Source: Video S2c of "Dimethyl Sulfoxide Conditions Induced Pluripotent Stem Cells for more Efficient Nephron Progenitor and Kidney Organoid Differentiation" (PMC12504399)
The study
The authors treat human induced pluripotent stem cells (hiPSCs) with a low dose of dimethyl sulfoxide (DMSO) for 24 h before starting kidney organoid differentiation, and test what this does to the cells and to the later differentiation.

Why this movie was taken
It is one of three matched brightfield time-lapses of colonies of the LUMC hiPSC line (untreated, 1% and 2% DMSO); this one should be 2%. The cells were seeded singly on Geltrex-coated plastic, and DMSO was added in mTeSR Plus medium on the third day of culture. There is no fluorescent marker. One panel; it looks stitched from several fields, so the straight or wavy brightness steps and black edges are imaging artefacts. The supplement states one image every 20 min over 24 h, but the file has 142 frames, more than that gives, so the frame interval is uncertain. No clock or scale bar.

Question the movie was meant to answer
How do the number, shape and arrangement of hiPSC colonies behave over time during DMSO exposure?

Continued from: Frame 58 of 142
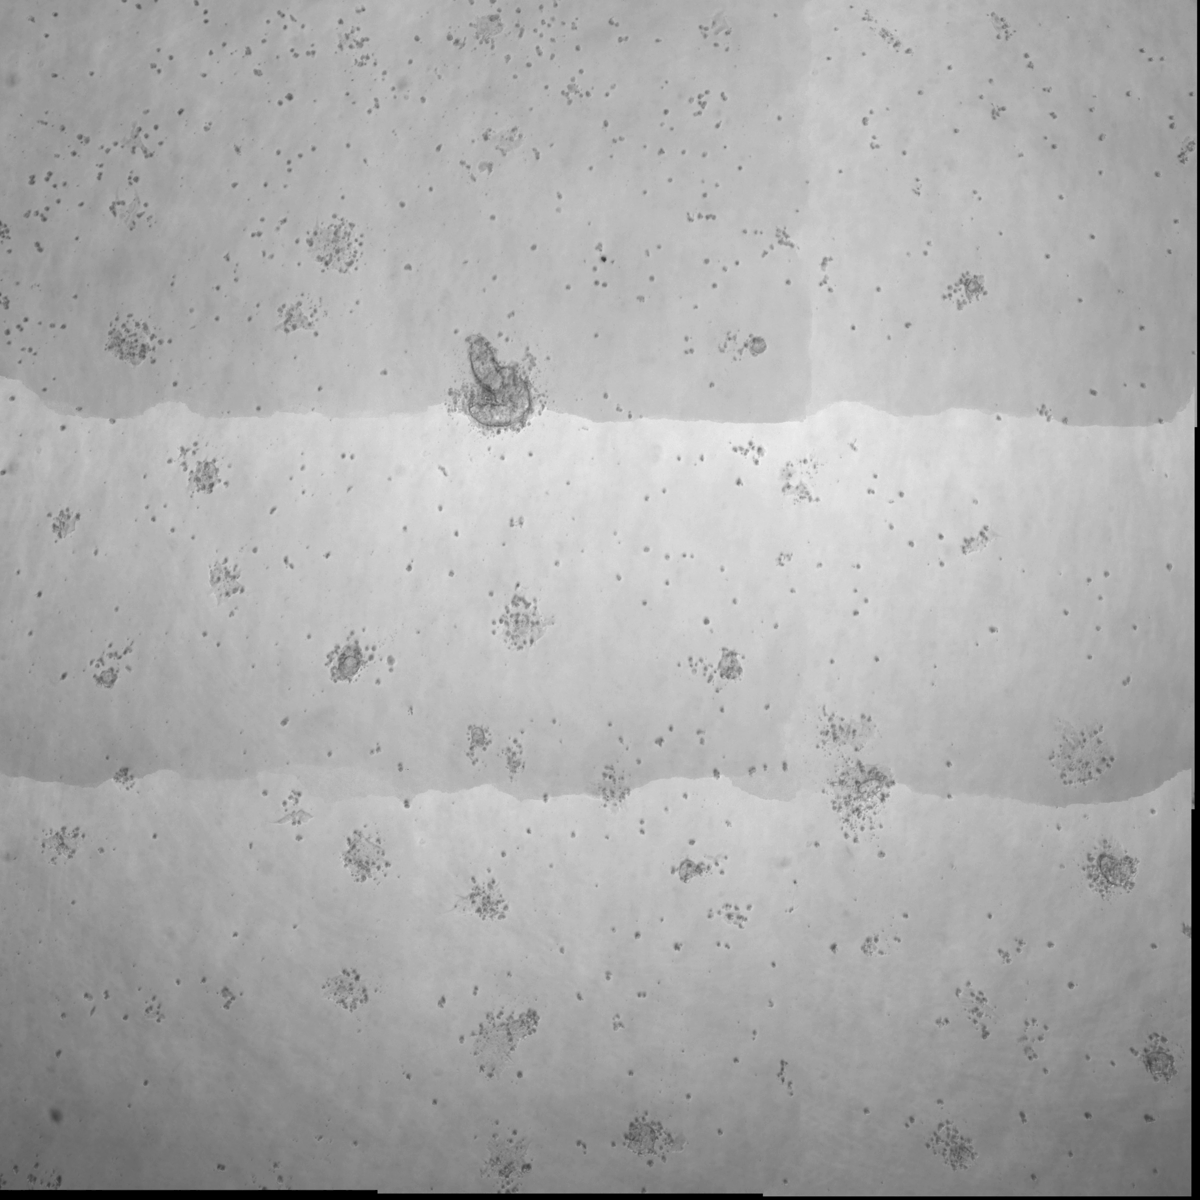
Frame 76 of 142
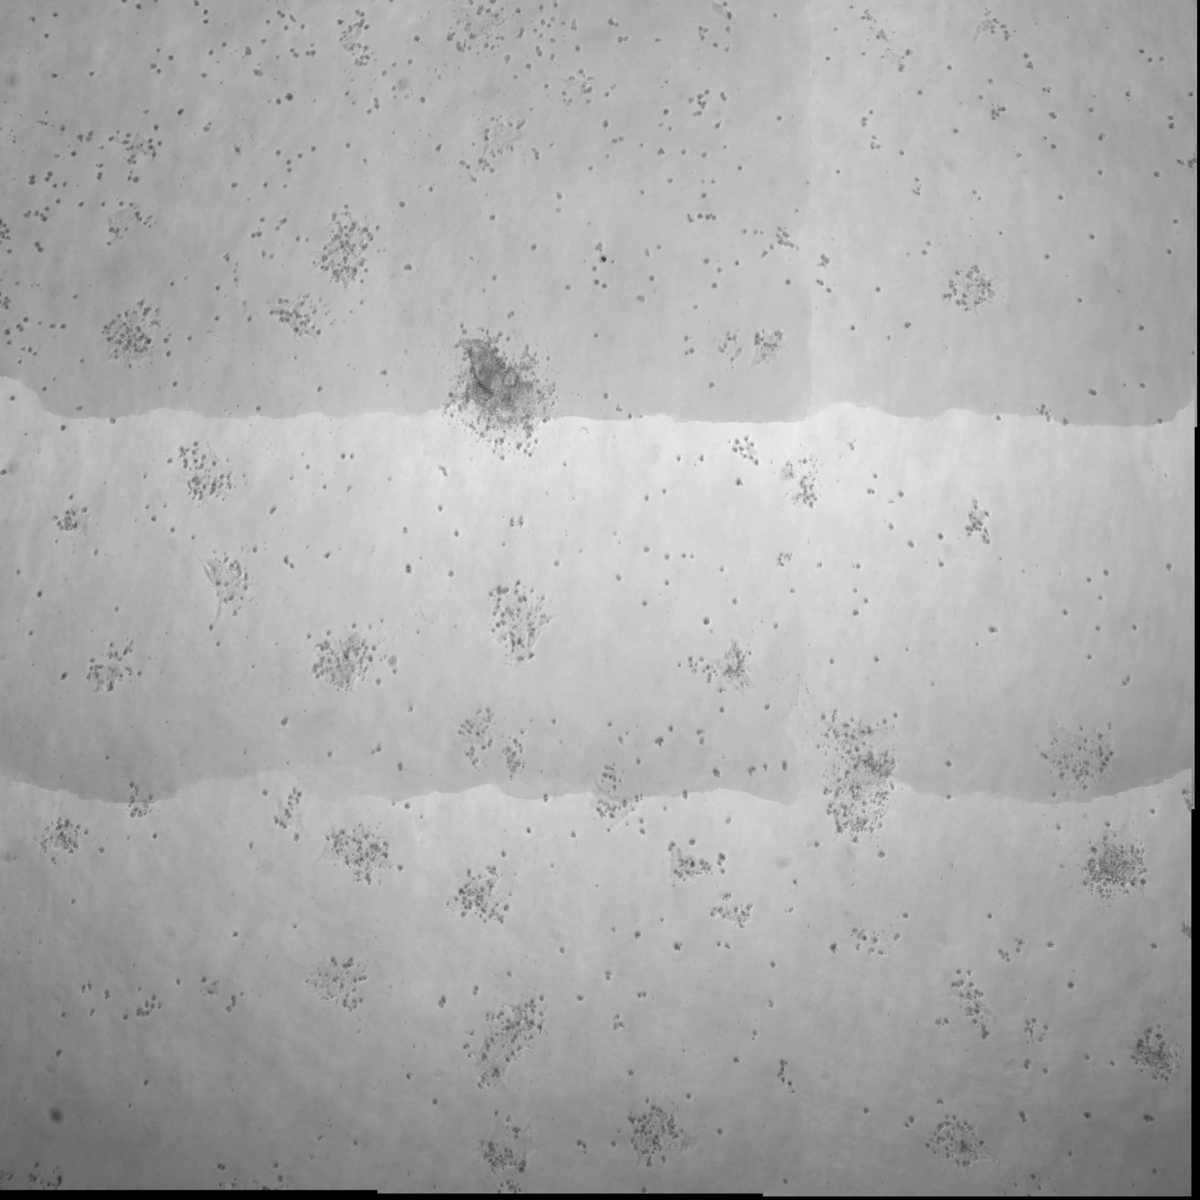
Re-spreading now reaches the largest colony. Mainly between frames 61 and 67 its lower lobe loses the smooth folded rim, and a thin skirt dotted with rounded cells extends onto the matrix around a dense, ragged core. The area enclosed by its cells grows about 40% from frame 58. A rim that unfolds and grips the Geltrex again would look like this, and so would junctions loosening; the pale advancing margin favours the first. Size therefore delays the change rather than preventing it. The small smooth ball I singled out has opened too.

Most medium-sized colonies widen further and lose their dark centres, and across the field the typical colony outline is now more than twice its starting size. Thin sheets with pointed corners and processes are clear at several margins; one small colony spreads as an angular flat sheet and grows a long tail by about frame 70. These cells are probably alive and gripping the matrix, even if many rounded neighbours on top of them are dying. Without dense cores, colony borders are hard to see, but rounded cells still mark most of the original sites. Round cells within colonies have become far more visible than in the untreated well, partly because opening cores exposes them.

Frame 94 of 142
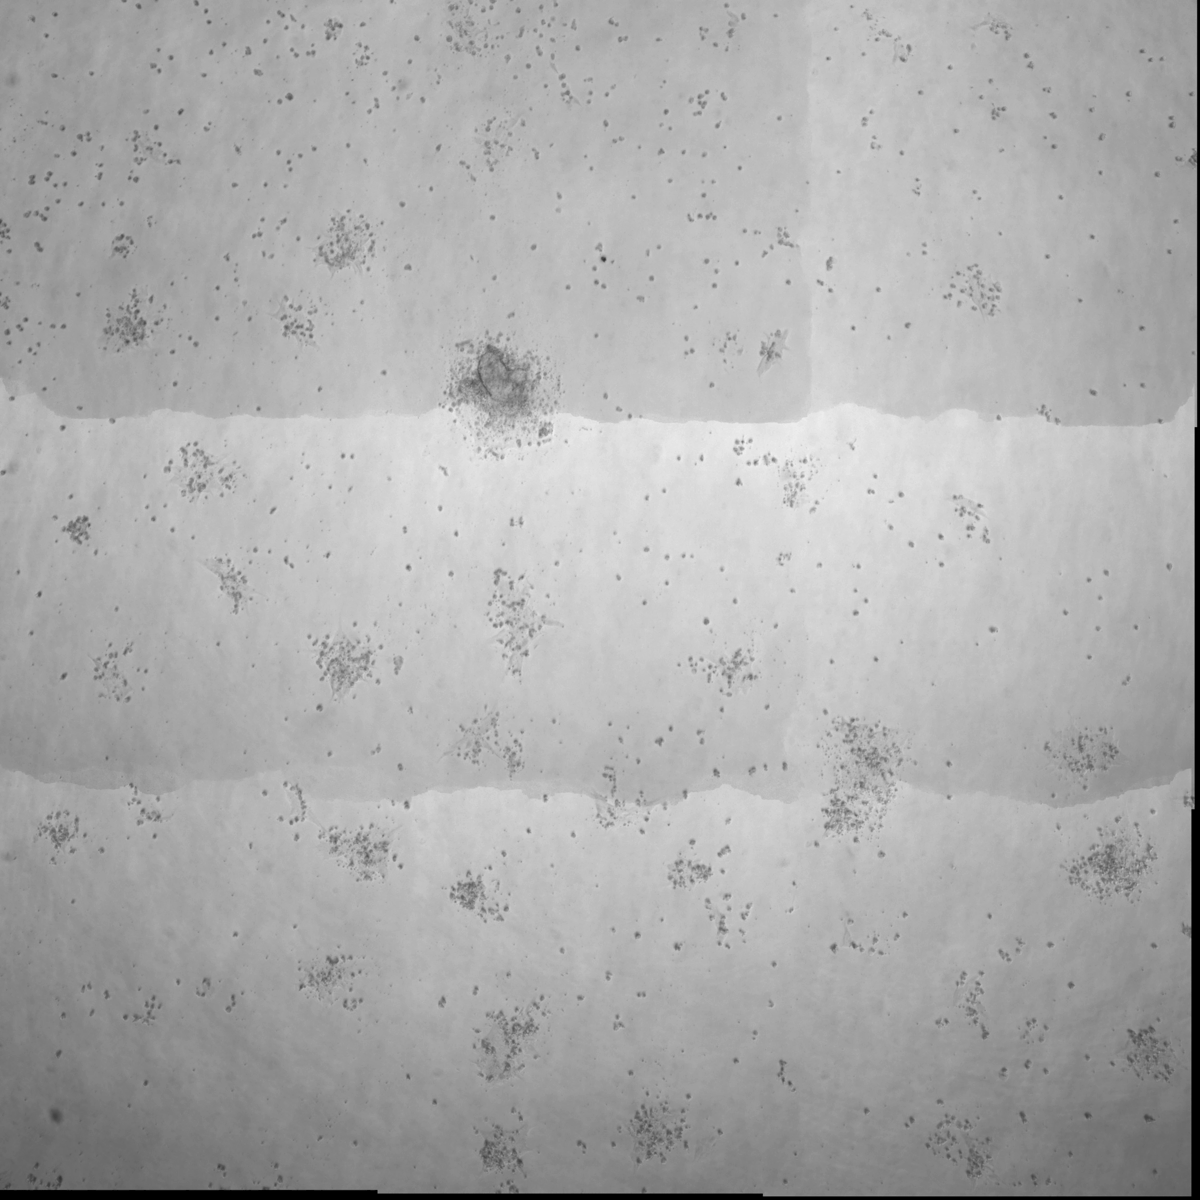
Re-spread colonies are still contractile, because some now pull themselves back together. Two of the smallest open clusters condense into tight clumps, one of them mainly between frames 82 and 88, and two medium colonies regain darker centres. The small tailed colony withdraws its tail and narrows, keeping one thin, flat corner on the matrix. Spreading is therefore reversible locally, with cell-cell adhesion and actomyosin tension probably re-engaging where enough cells stay in contact. The largest colony's dense core also rounds up around a visible internal fold, inside a more even skirt of flat and rounded cells whose outline still creeps outward, about 10% in area over this interval.

Other colonies keep going the opposite way: one dense colony spreads and loses its dark centre, and another lengthens while a thin process reaches sideways from about frame 88. Cells thus alternate between gripping matrix and gripping neighbours. Isolated round bodies on bare matrix hardly move: about 95% are still in place from one interval to the next, suggesting that most are dead or inactive. The same is true of those in the untreated well, so they say little about DMSO.

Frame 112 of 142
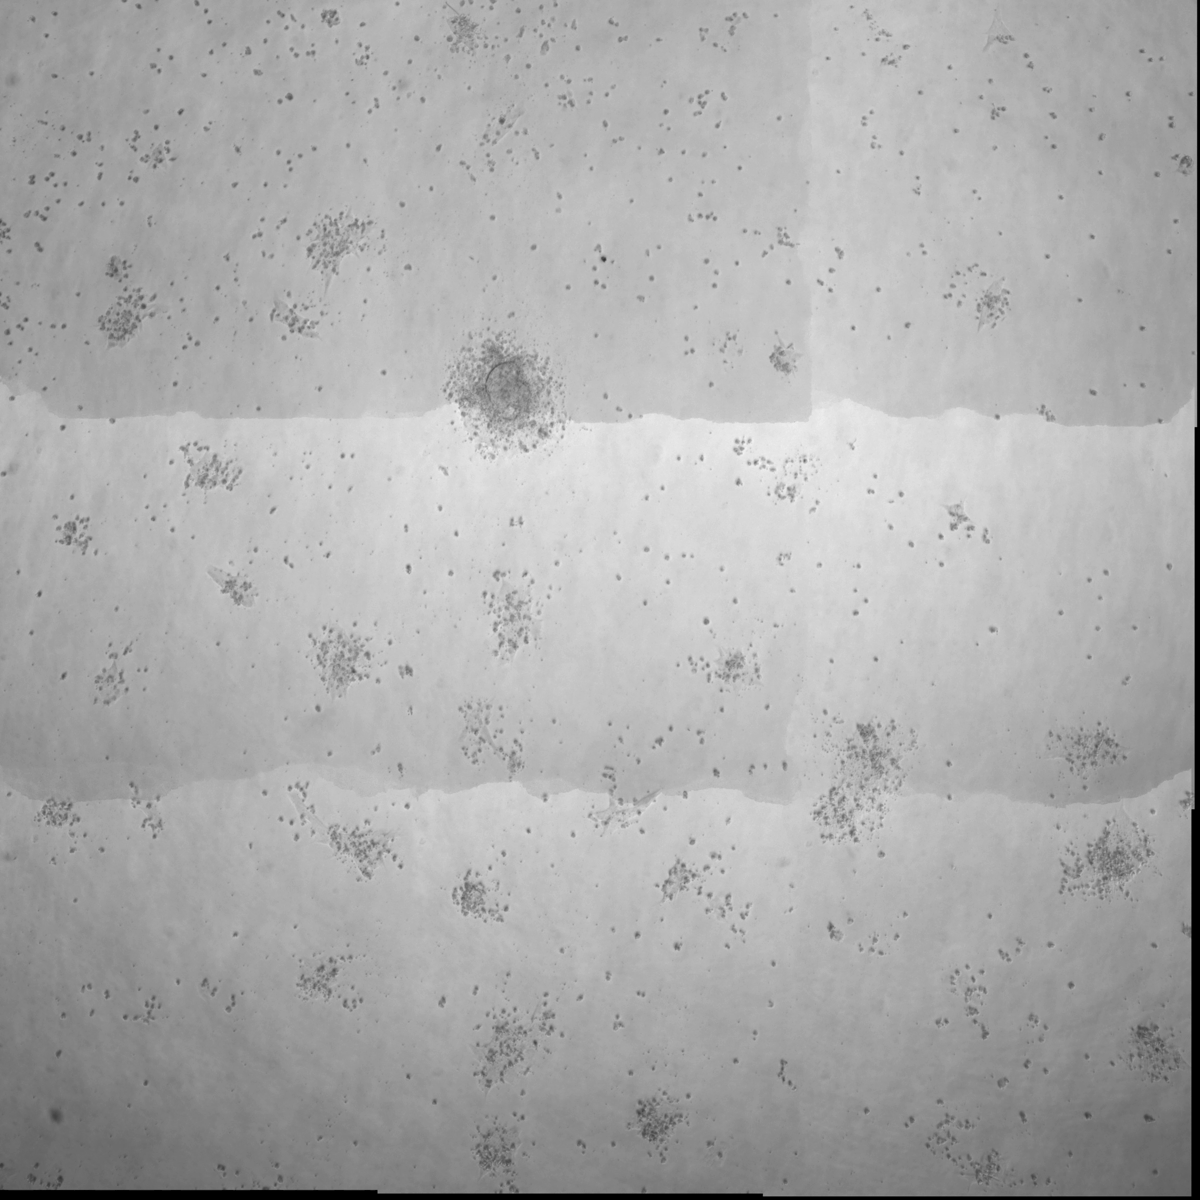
Contraction and re-spreading keep alternating in the surviving cells, and neither has won. The elongated colony below the largest one withdraws its sideways process and shortens, so that reach was temporary. In the narrow, formerly tailed colony the rounded cells gather at the centre, but thin flat sheets still reach out at both ends, so it has shortened without letting go of the matrix. In two open clusters to its right the cells gather around small centres, with spiky processes still on the matrix and some round bodies left behind. Probably only cells that still share junctions can transmit actomyosin tension; the stranded bodies may be dead or uncoupled.

Condensation does not last everywhere. One tight little clump I described earlier loosens again from about frame 100. Elsewhere thin cells stretch onto matrix, and a medium colony grows a pointed extension, so adhesion to Geltrex remains functional. Net spreading across the field has slowed compared with frames 41 to 76.

The largest colony's folds shift until its core is nearly round with a circular internal contour, inside a wide skirt. That contour could be a folded sheet or a lumen; brightfield cannot distinguish them. Growth by division cannot be separated from spreading here.

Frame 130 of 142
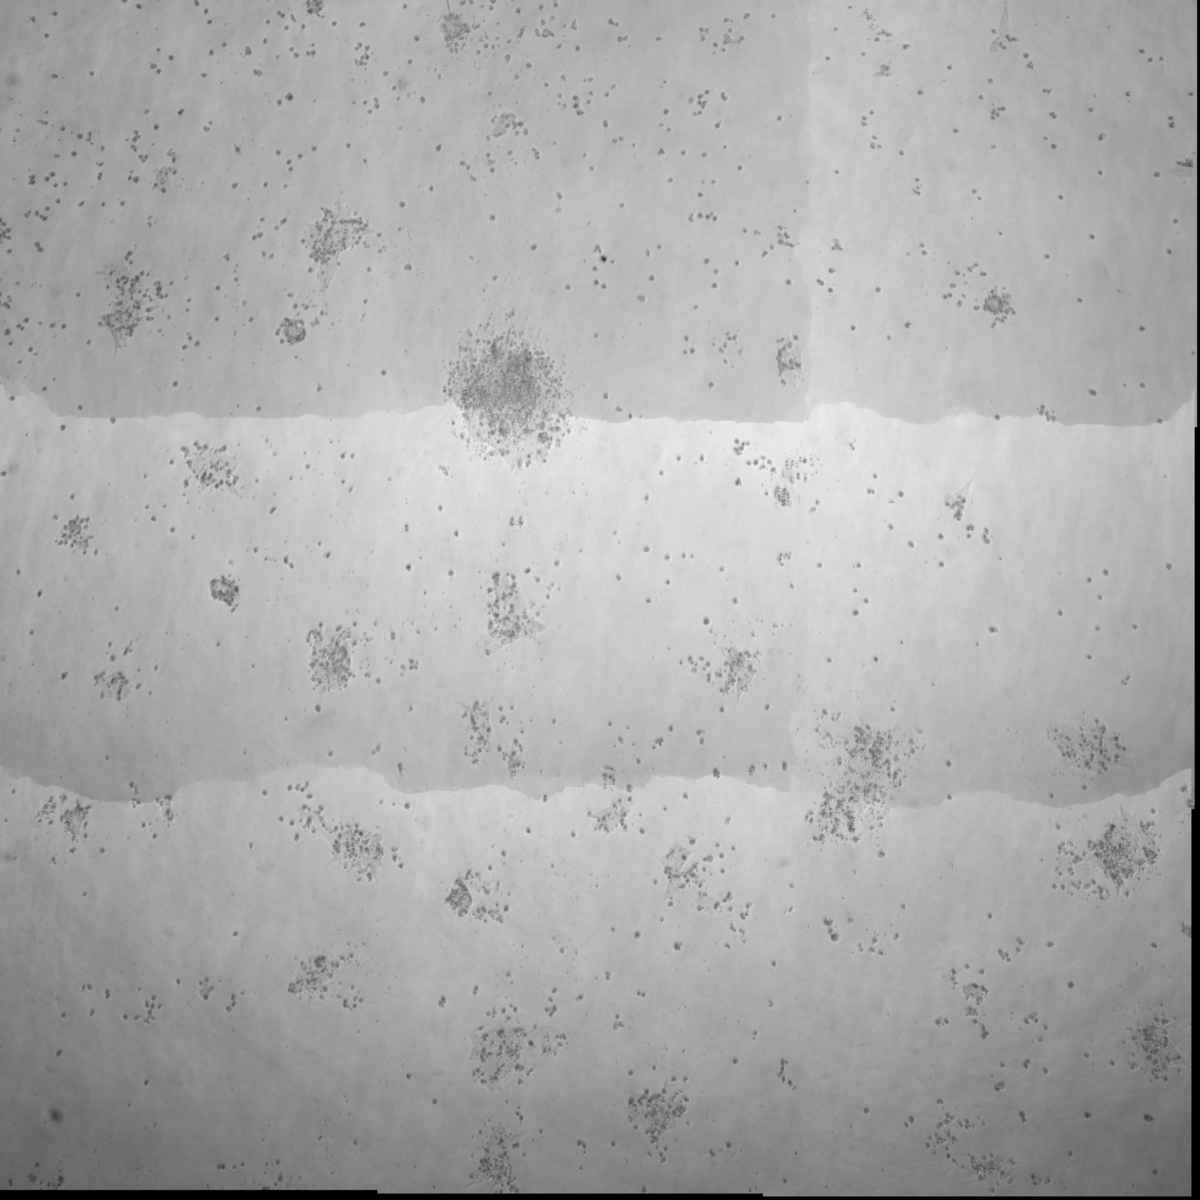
The largest colony's core is finally flattening, as the last of its folded tissue opens out. Its circular contour persists to about frame 118, fades by 121 and is gone by 124, leaving a broad, nearly even disc. A fold that flattens or a lumen that collapses could both do this, so the contour was at least not a stable cyst. The disc is probably not just loose cells: its margin is a thin, ruffled, pale edge with fine points on the matrix, as in a spreading epithelial sheet, and its area grows about 10% while the centre thins. That suggests cells moving from the pile into the layer, although loosening inside it cannot be excluded.

Some small colonies show the opposite. The formerly tailed one draws in both flat ends and becomes a tight ball by about frame 124, and two open clusters on either side of the largest colony condense likewise, letting go of their thin points. Meanwhile a dense colony widens into its small neighbour as a flat sheet with pointed corners, and another loosens. Contractility therefore persists locally, and size no longer predicts which way a colony goes. Most isolated round bodies stay put, again consistent with death or inactivity.

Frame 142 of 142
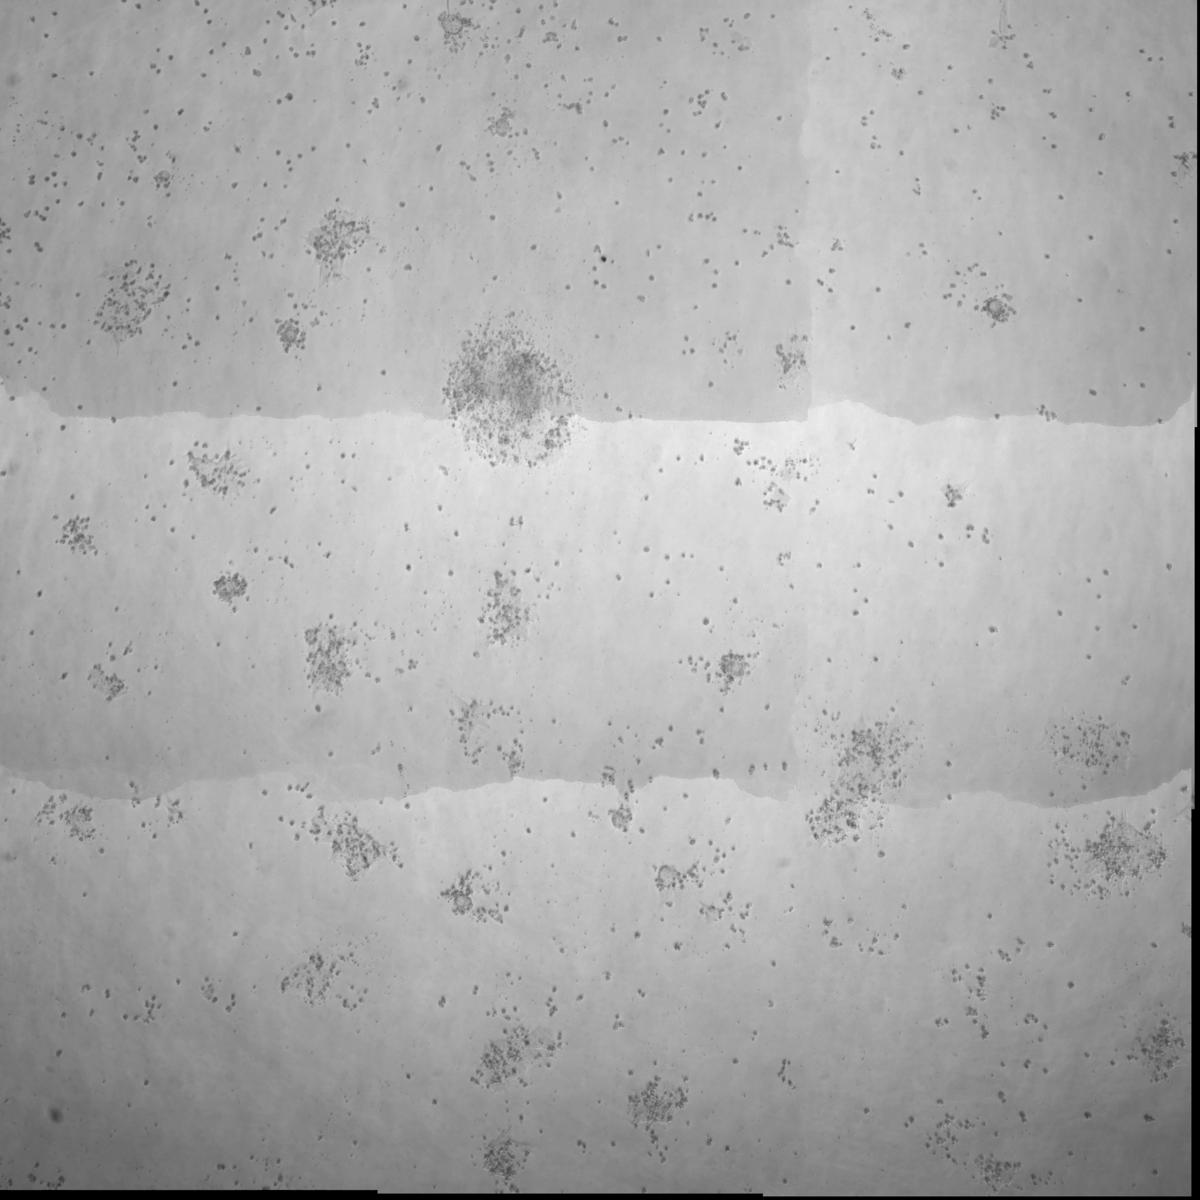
The surviving cells are still switching between gathering and spreading when the movie ends, so the culture reaches no stable state. In the largest colony, the even disc becomes patchy from about frame 136: two denser areas form on either side of a paler seam while the lower part thins to a flat sheet dotted with rounded cells. Its area grows only about 5% more, yet it is now nearly twice what it was at frame 58. The denser areas may be cells pulling together, or simply the last tissue still to flatten.

The colony to its lower right draws in a pointed process and condenses into a tight core, mainly between frames 134 and 140, and two small clusters contract into clumps. The small ball that formed from the tailed colony stays compact, although its centre turns paler, and the dense colony that met its neighbour goes on flattening.

Overall, few smooth, dense colonies remain, and the cells mostly keep their original sites, as flat patches carrying rounded cells. Untreated colonies end as much smoother, broader sheets, many of them joined. DMSO thus probably shifts cells early toward contraction and leaves recovery incomplete, but whether it weakens adhesion or survival needs a marker.

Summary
HiPSC colonies hold their form by balancing E-cadherin junctions, actomyosin tension and integrin grip on Geltrex. Here that balance swings toward contraction and then partly back. At frame 1 many colonies are compact, and others are stretched between anchored corners. By frame 12 tension has beaten matrix grip: stretched colonies round up, and the largest one's outer sheets peel off and are reeled together along intact bridges, more than halving its footprint. From about frame 12 to 28 rims become ragged and the smallest colonies loosen. Compact cores form by frame 41, then many flatten between 47 and 58, with thin pale sheets and processes returning to the matrix under rounded cells. The typical outline is more than twice its starting size by frame 76. The largest colony collects loose bodies from about frame 24, loses its smooth rim by 67 and nearly doubles its area between 58 and 142. Later, some clusters recondense (82–88, 124, 134–140) while others spread. No stable state is reached, and growth by division cannot be separated from spreading. Whether the rounded cells are dying is unresolved. Elapsed hours cannot be given because the frame interval is uncertain.

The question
This movie, with its matched wells, answers it largely. Colonies change from compact or stretched shapes (frame 1) to dense balls with ragged rims (28–41), then to flat patches carrying rounded cells (58 onward), a few re-forming cores (112, 142). Their arrangement is conserved: most sites persist, while parts already linked are drawn together. Number changes little as far as sites can be followed, but borders become hard to count from about frame 58.

The untreated well behaves differently: its colonies flatten from the start, push out points and end as broad, often joined sheets. The 1% well contracts less than this one and also re-spreads. The GFP line repeats the order. Its colony area falls from 13% to 10% of the field at 1% and from 12% to 6% at 2%, then partly recovers, while the untreated area rises to 19%. Colony number falls there only without DMSO (178 to 155), consistent with joining; at 2% it stays near 187. This supports the file being the 2% dose and DMSO as the likely cause of contraction, with one well per condition in each line.

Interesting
1. Matrix grip fails before junctions (frames 1–12), and neither untreated well shows this early contraction. A dose-dependent rise in contractility or drop in integrin adhesion would both fit. I am fairly confident of the DMSO link, not of the mechanism. Traction force microscopy, with blebbistatin and an osmotic control, would test it.

2. Contraction is followed by partial recovery while DMSO is presumably still present. Thin margins return from about frame 47 here, and GFP colonies at 2% begin to regain area after mid-movie. Cells may adapt, or survivors may re-spread as damaged cells round up. Confidence is moderate. Live myosin and paxillin reporters with a death dye would separate these.

3. The largest colony keeps its smooth outer rim longest (to 58, lost by 67), although it sheds bodies early. Folding that keeps cells off the matrix could delay re-spreading. Confidence is low, because it is one folded colony. Micropatterned colonies of set sizes, with a live caspase reporter, would test it.

